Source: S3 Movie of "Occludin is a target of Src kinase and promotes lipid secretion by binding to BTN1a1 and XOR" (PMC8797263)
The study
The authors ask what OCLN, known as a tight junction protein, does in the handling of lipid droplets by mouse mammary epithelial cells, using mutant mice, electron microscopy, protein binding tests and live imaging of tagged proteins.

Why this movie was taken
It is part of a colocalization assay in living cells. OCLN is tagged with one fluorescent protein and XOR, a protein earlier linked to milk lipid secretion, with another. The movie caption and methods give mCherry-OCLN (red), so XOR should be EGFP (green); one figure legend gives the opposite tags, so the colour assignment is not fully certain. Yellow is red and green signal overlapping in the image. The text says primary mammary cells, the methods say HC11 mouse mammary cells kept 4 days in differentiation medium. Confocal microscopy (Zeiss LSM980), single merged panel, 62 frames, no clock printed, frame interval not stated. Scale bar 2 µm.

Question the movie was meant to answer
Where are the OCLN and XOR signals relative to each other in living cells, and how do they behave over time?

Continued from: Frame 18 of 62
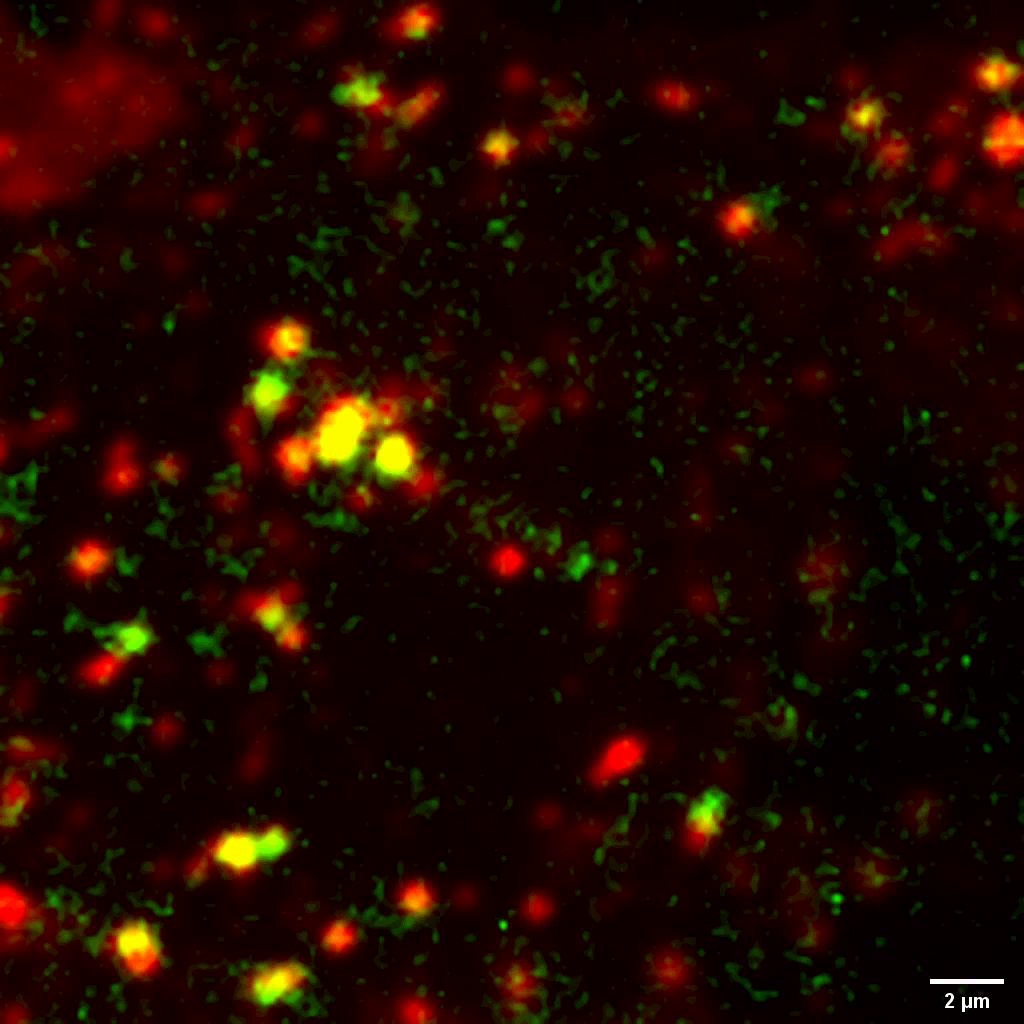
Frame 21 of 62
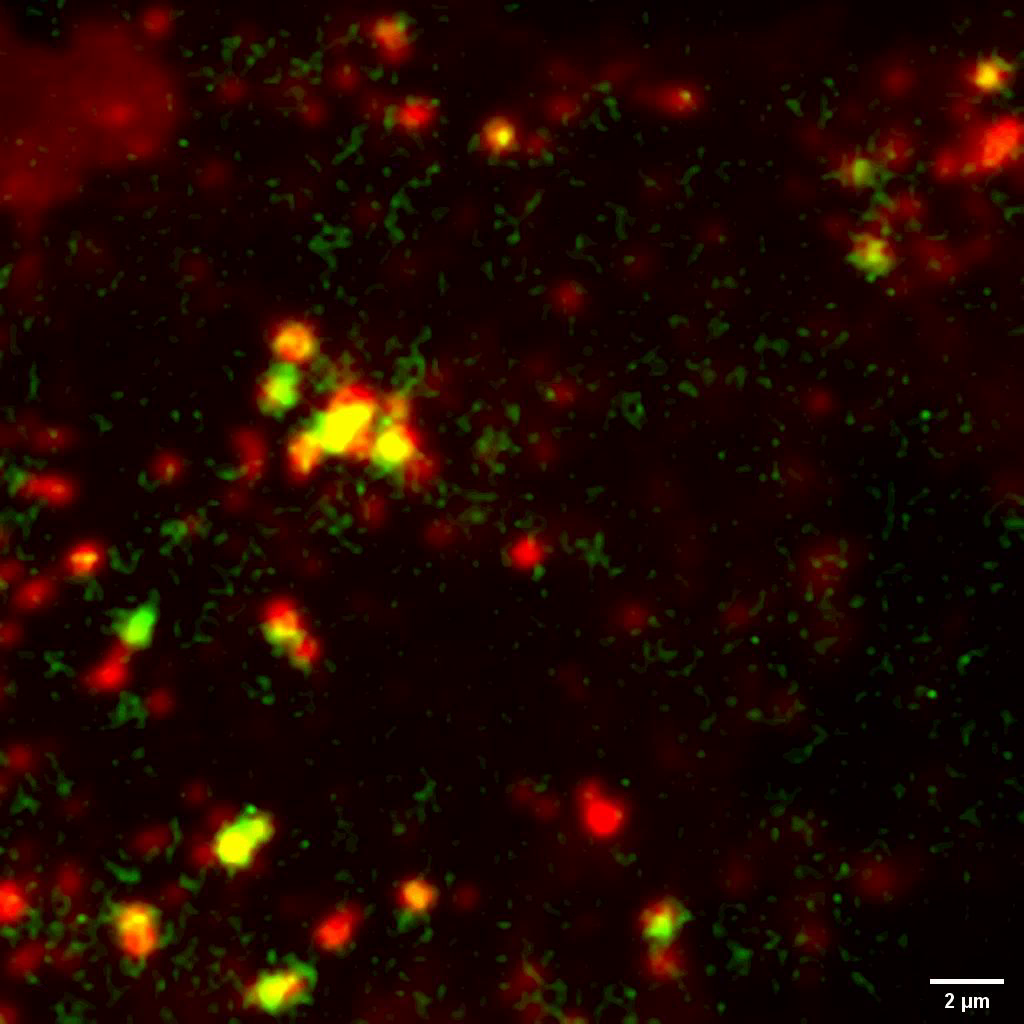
The lower-right carrier of OCLN and XOR strengthens the timing explanation. It rests for one step, then travels about 3 µm away from the cluster over the next two. Midway, a spread-out XOR signal lies over 1 µm ahead of OCLN, and the two overlap again at the end of the run, beside an OCLN-rich body that was already there. One body imaged first in OCLN fits best, although linked vesicles remain possible.

The long-running carrier from the main cluster probably keeps going too: a double-labelled body swerves and ends nearly 4 µm farther out, again with XOR spread ahead midway and overlap at the end.

Timing cannot explain every offset. At the left, an XOR-rich body, which itself holds weaker OCLN, and an OCLN punctum both stay nearly still, more than 1 µm apart on most steps, so they are probably separate, loosely associated structures.

The OCLN-only carrier travels another 1.6 µm in uneven steps. A smaller OCLN lobe shifts around its side, suggesting a second vesicle or a deforming membrane, and it still gains no lasting XOR.

In the main cluster, the two brightest bodies close their gap but keep distinct cores, again showing reversible contact rather than fusion.

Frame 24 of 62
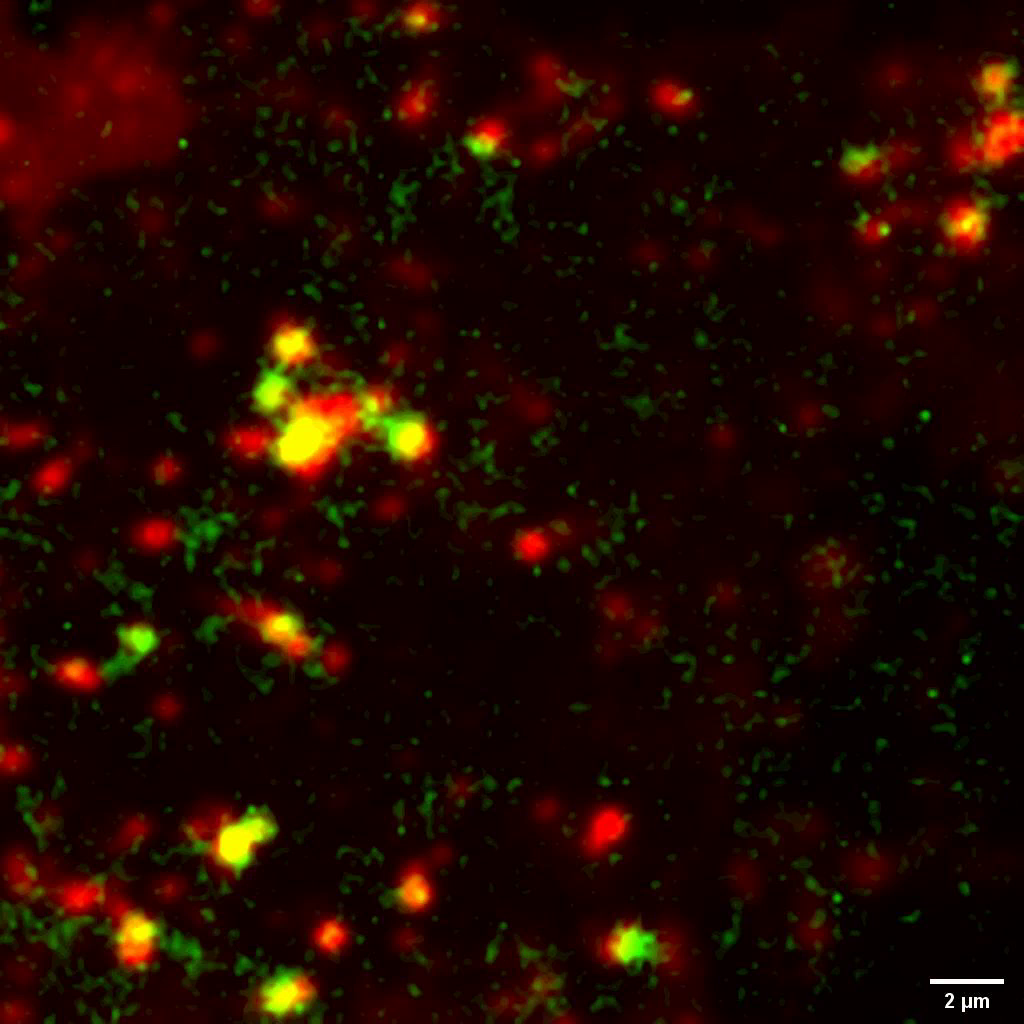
A carrier holding both OCLN and XOR reverses direction, which gives the best evidence yet that many apparent separations come from sequential imaging. At lower right, it runs back toward the main cluster, turns within about one step, and returns almost to its start. XOR lies nearly 2 µm ahead of OCLN on the way out, then again ahead on the way back, and the two overlap when the run ends. A fixed pair of vesicles would need to swap order at the turn, so one body imaged in OCLN before XOR fits better. The turn probably reflects opposing motors or a switch of track. The OCLN-rich body near its starting point stays nearly still, so it is separate.

Near the upper right, a double-labelled body, probably the carrier that left the main cluster earlier, travels about 2.7 µm with XOR briefly ahead, then regains overlap and stops beside other OCLN bodies. If it is the same carrier, it has ended over 12 µm from where its run began.

In the main cluster, the two brightest bodies move apart from about 1.5 to nearly 3 µm between centres, leaving a small double-labelled piece between them. Both keep OCLN and XOR, so close contact again proves reversible.

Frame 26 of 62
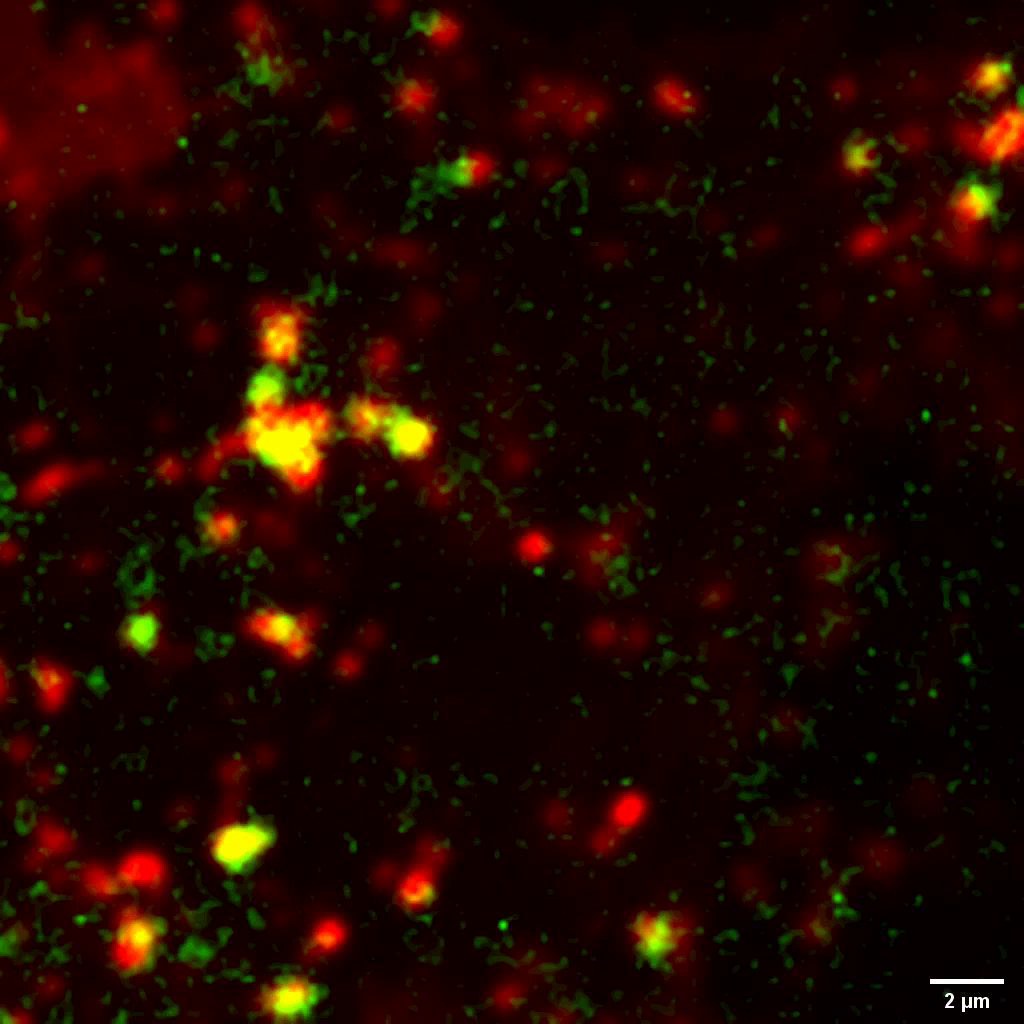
An OCLN body at left regains XOR overlap as it stops, again tying apparent co-localization to motion. Below and left of the main cluster, an OCLN punctum lies about 1.3 µm from a diffuse XOR patch; one step later it has travelled nearly 2 µm to about where the patch lay, and both signals then stay together. One carrier imaged in OCLN before XOR would give this, although an OCLN vesicle docking at an XOR-bearing structure could too.

Farther left, the still XOR-rich body keeps its place while its OCLN neighbour moves nearly 1 µm away, supporting two separate structures there.

In the main cluster, a smaller body with both proteins becomes clear between the two brightest. It seems to bridge them for one frame, then a narrow gap reopens on the larger body's side, so the bridge is probably brief contact, not fusion.

The OCLN-only carrier advances about 0.8 µm without XOR. Its smaller lobe separates, then nearly touches it again, favouring a second vesicle.

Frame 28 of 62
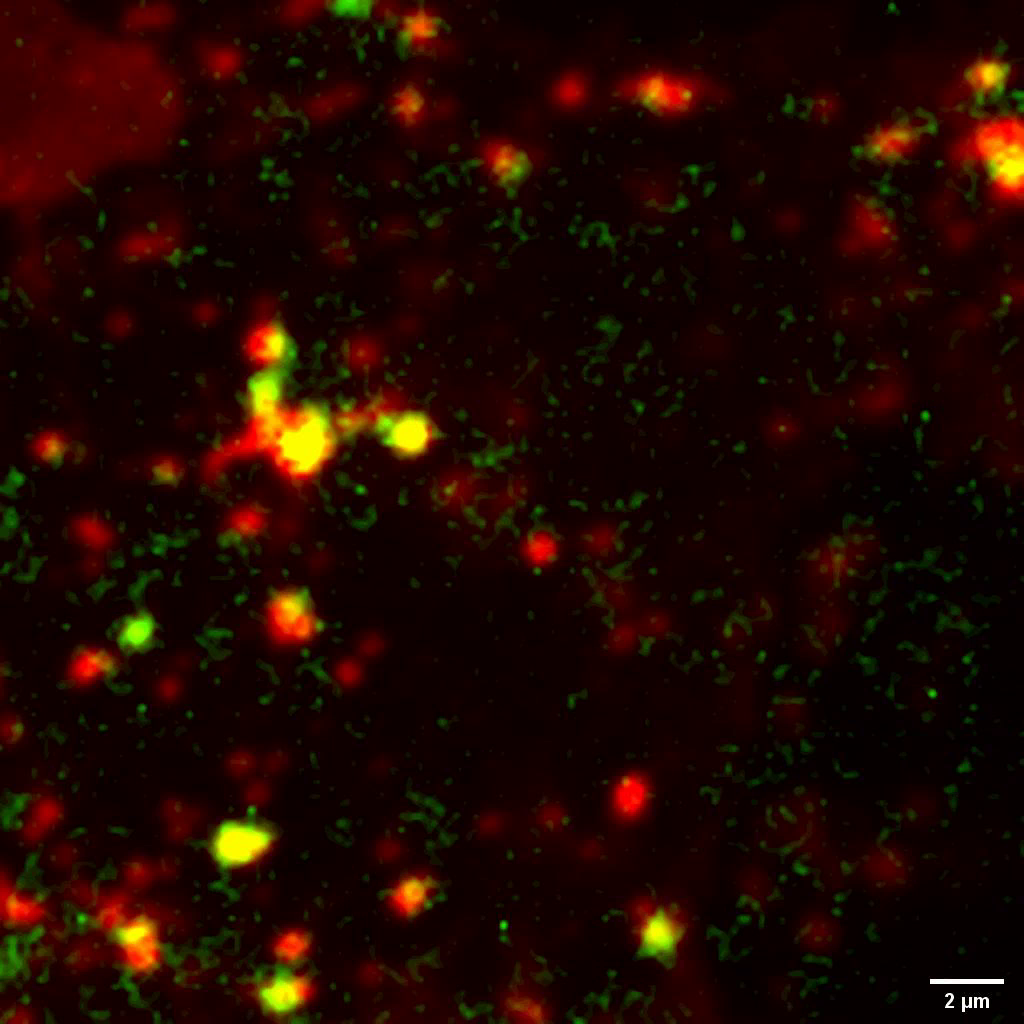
Some OCLN–XOR offsets persist in nearly still bodies, so they reflect real spatial arrangement. The long-standing double-labelled body below the main cluster reshapes, then moves only about 0.2 µm while XOR stays concentrated on the side facing the cluster and OCLN on the other. This fits two touching vesicles or unequal domains of one. The carrier that regained overlap last time, by contrast, is soon moving again: OCLN shifts about 0.8 µm in the last step, with only weak XOR nearby.

Near the upper edge, OCLN puncta give way to a curved structure over 3 µm long, then to a rounded OCLN punctum and an elongated body carrying both proteins. A tubule may have divided, but aligned carriers or motion during scanning could look similar.

At left, the OCLN body reverses to approach the still XOR-rich body, from nearly 3 to about 1.6 µm between centres, with weak XOR on its leading side. This looks like a chance approach as much as directed docking.

In the main cluster, the largest body compacts beside an OCLN-rich arm with little XOR, already faintly present at the start, while the bridging body thins, supporting brief contact.

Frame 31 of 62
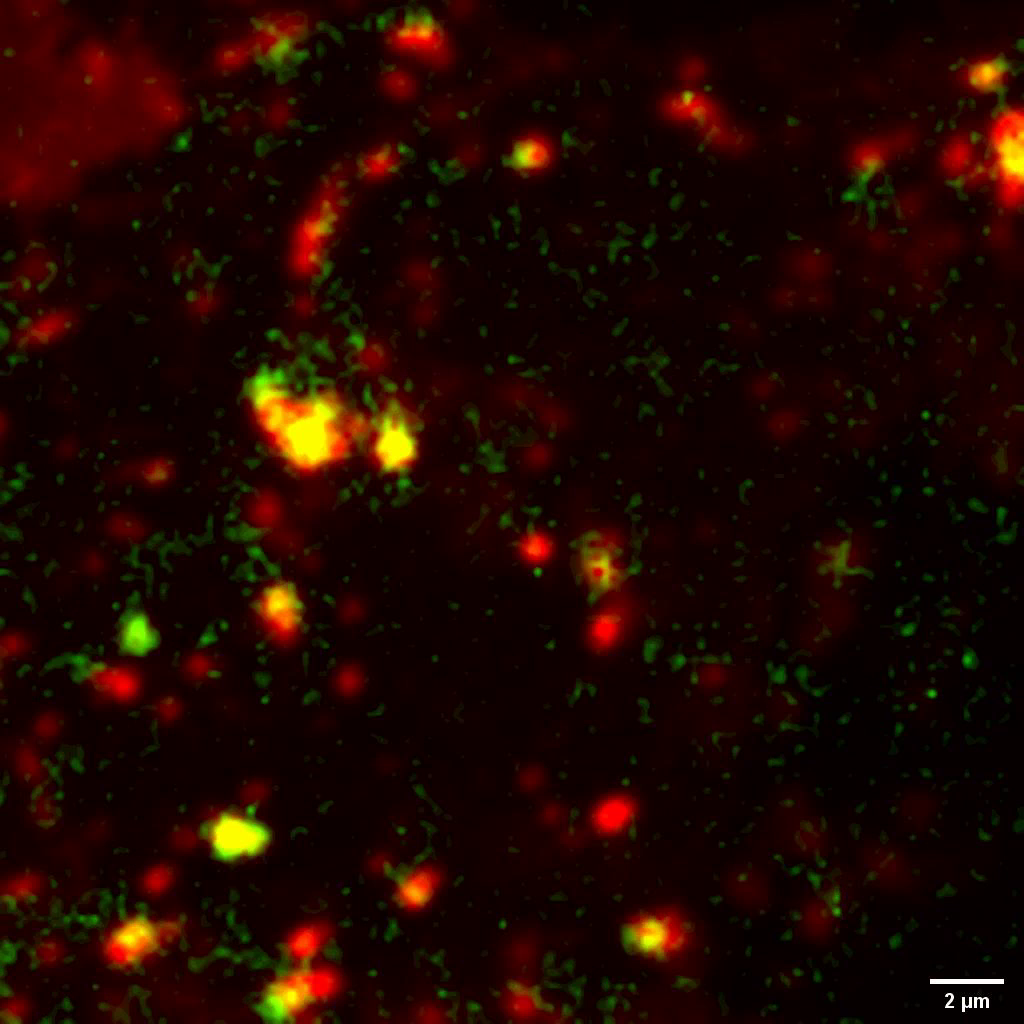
OCLN membranes around the main cluster reorganize in quick steps while its double-labelled core stays put. The OCLN-rich arm draws in to a stub within one step, then lies along the largest body's flank, so it was probably a flexible tubule or a small vesicle beside it.

The double-labelled body above the cluster holds its place for two steps and then is gone. In the same step, a curved OCLN structure over 2 µm long appears farther up, with only patchy XOR, and diffuse XOR lies between it and the cluster. The body may have stretched and left, or OCLN carriers seen farther up may have run toward the cluster. If OCLN is imaged first, XOR lying on the cluster side favours the second reading, but the body's fate stays open.

Below the cluster, XOR keeps to the cluster-facing side of a nearly still body, supporting a real arrangement. The OCLN-only carrier creeps about 0.6 µm, still without XOR.

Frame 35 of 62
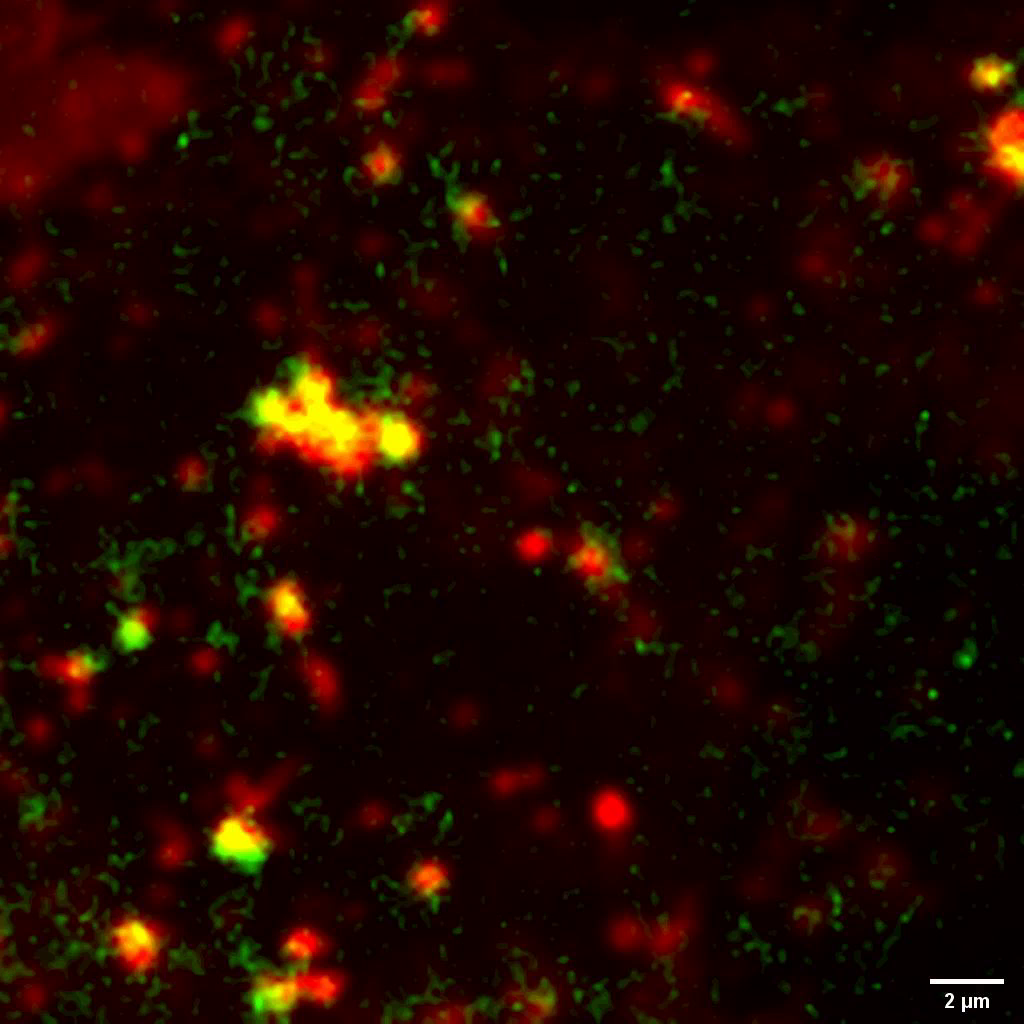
A carrier of OCLN and XOR appears to join the main cluster, settling part of my last question in favour of OCLN running inward. The curved OCLN structure above gives way to a punctum at the cluster's upper edge, with compact XOR about 1 µm ahead on the cluster side. One step later both signals coincide there as a new lobe, which persists through two more steps. This fits one moving carrier imaged in OCLN before XOR, then docking; recruitment of OCLN to XOR already there is possible. The lobe stays distinguishable, so fusion is not shown. The gap to the smaller bright body also closes.

At left, the mobile OCLN neighbour of the still XOR-rich body shuttles back and forth. Its XOR repeatedly lies where OCLN appears next and overlaps it between runs, so this neighbour probably carries XOR itself while remaining separate from the XOR-rich body.

At lower right, compact XOR disappears while OCLN remains; the double-labelled carrier may have left its OCLN-rich companion behind.

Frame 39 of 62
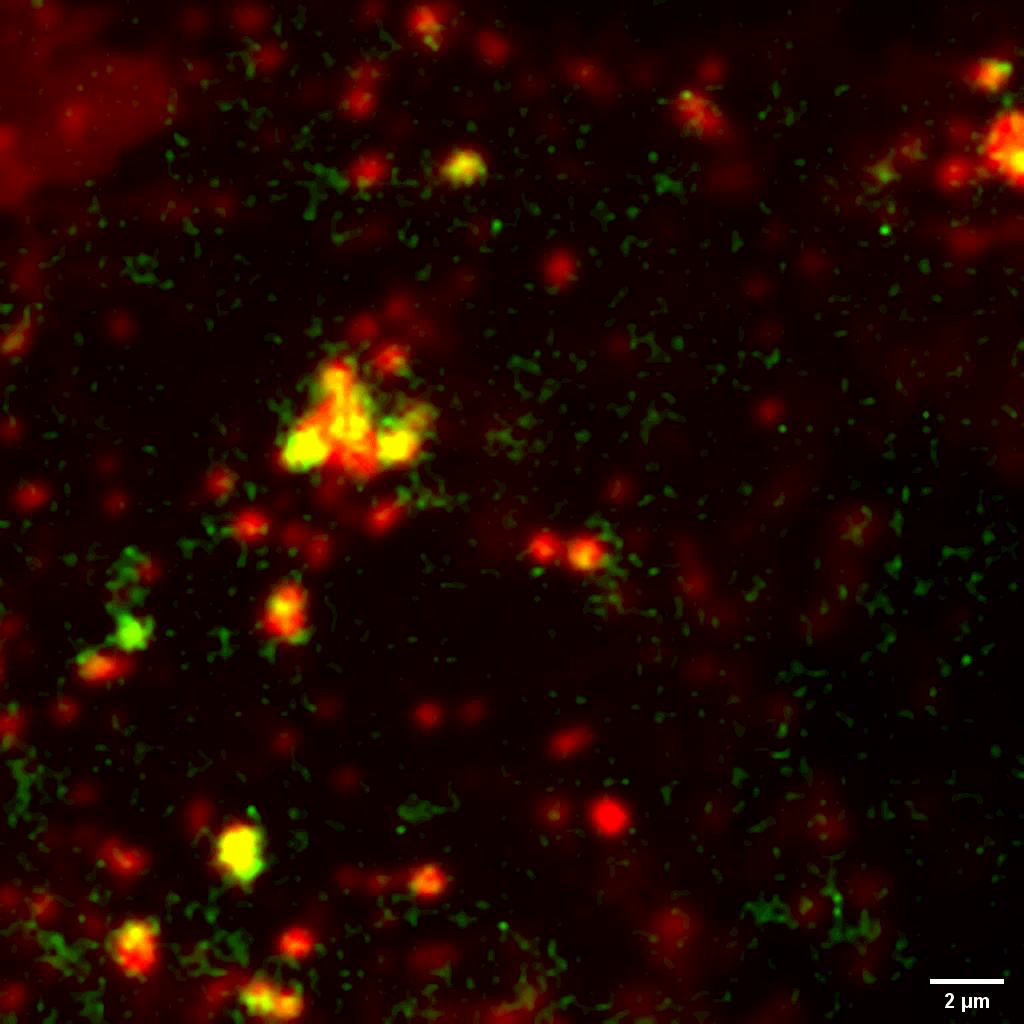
The main cluster folds into a more compact shape because one of its double-labelled parts moves relative to the rest. The body at its left end advances about 1.4 µm on a nearly constant heading, slowing toward the end, while the bright body opposite hardly moves. The lobe that docked last interval stays attached throughout, strengthening docking over a passing overlap. Slow cytoskeletal pulling or crowding could drive this; the lobes remain recognisable, so fusion is not shown.

The cluster may also shed OCLN membrane: an OCLN-rich bulge on its lower side is followed one step later by a separate punctum about 1 µm away, which persists. A passing vesicle could look similar.

Above the cluster, XOR again lies where OCLN moves next, then overlaps it as the body slows, supporting the timing explanation. To the lower right of the cluster, an OCLN-only punctum and a double-labelled body close from about 1.7 to 1.1 µm without visible exchange of XOR, so proximity alone does not mix their contents.

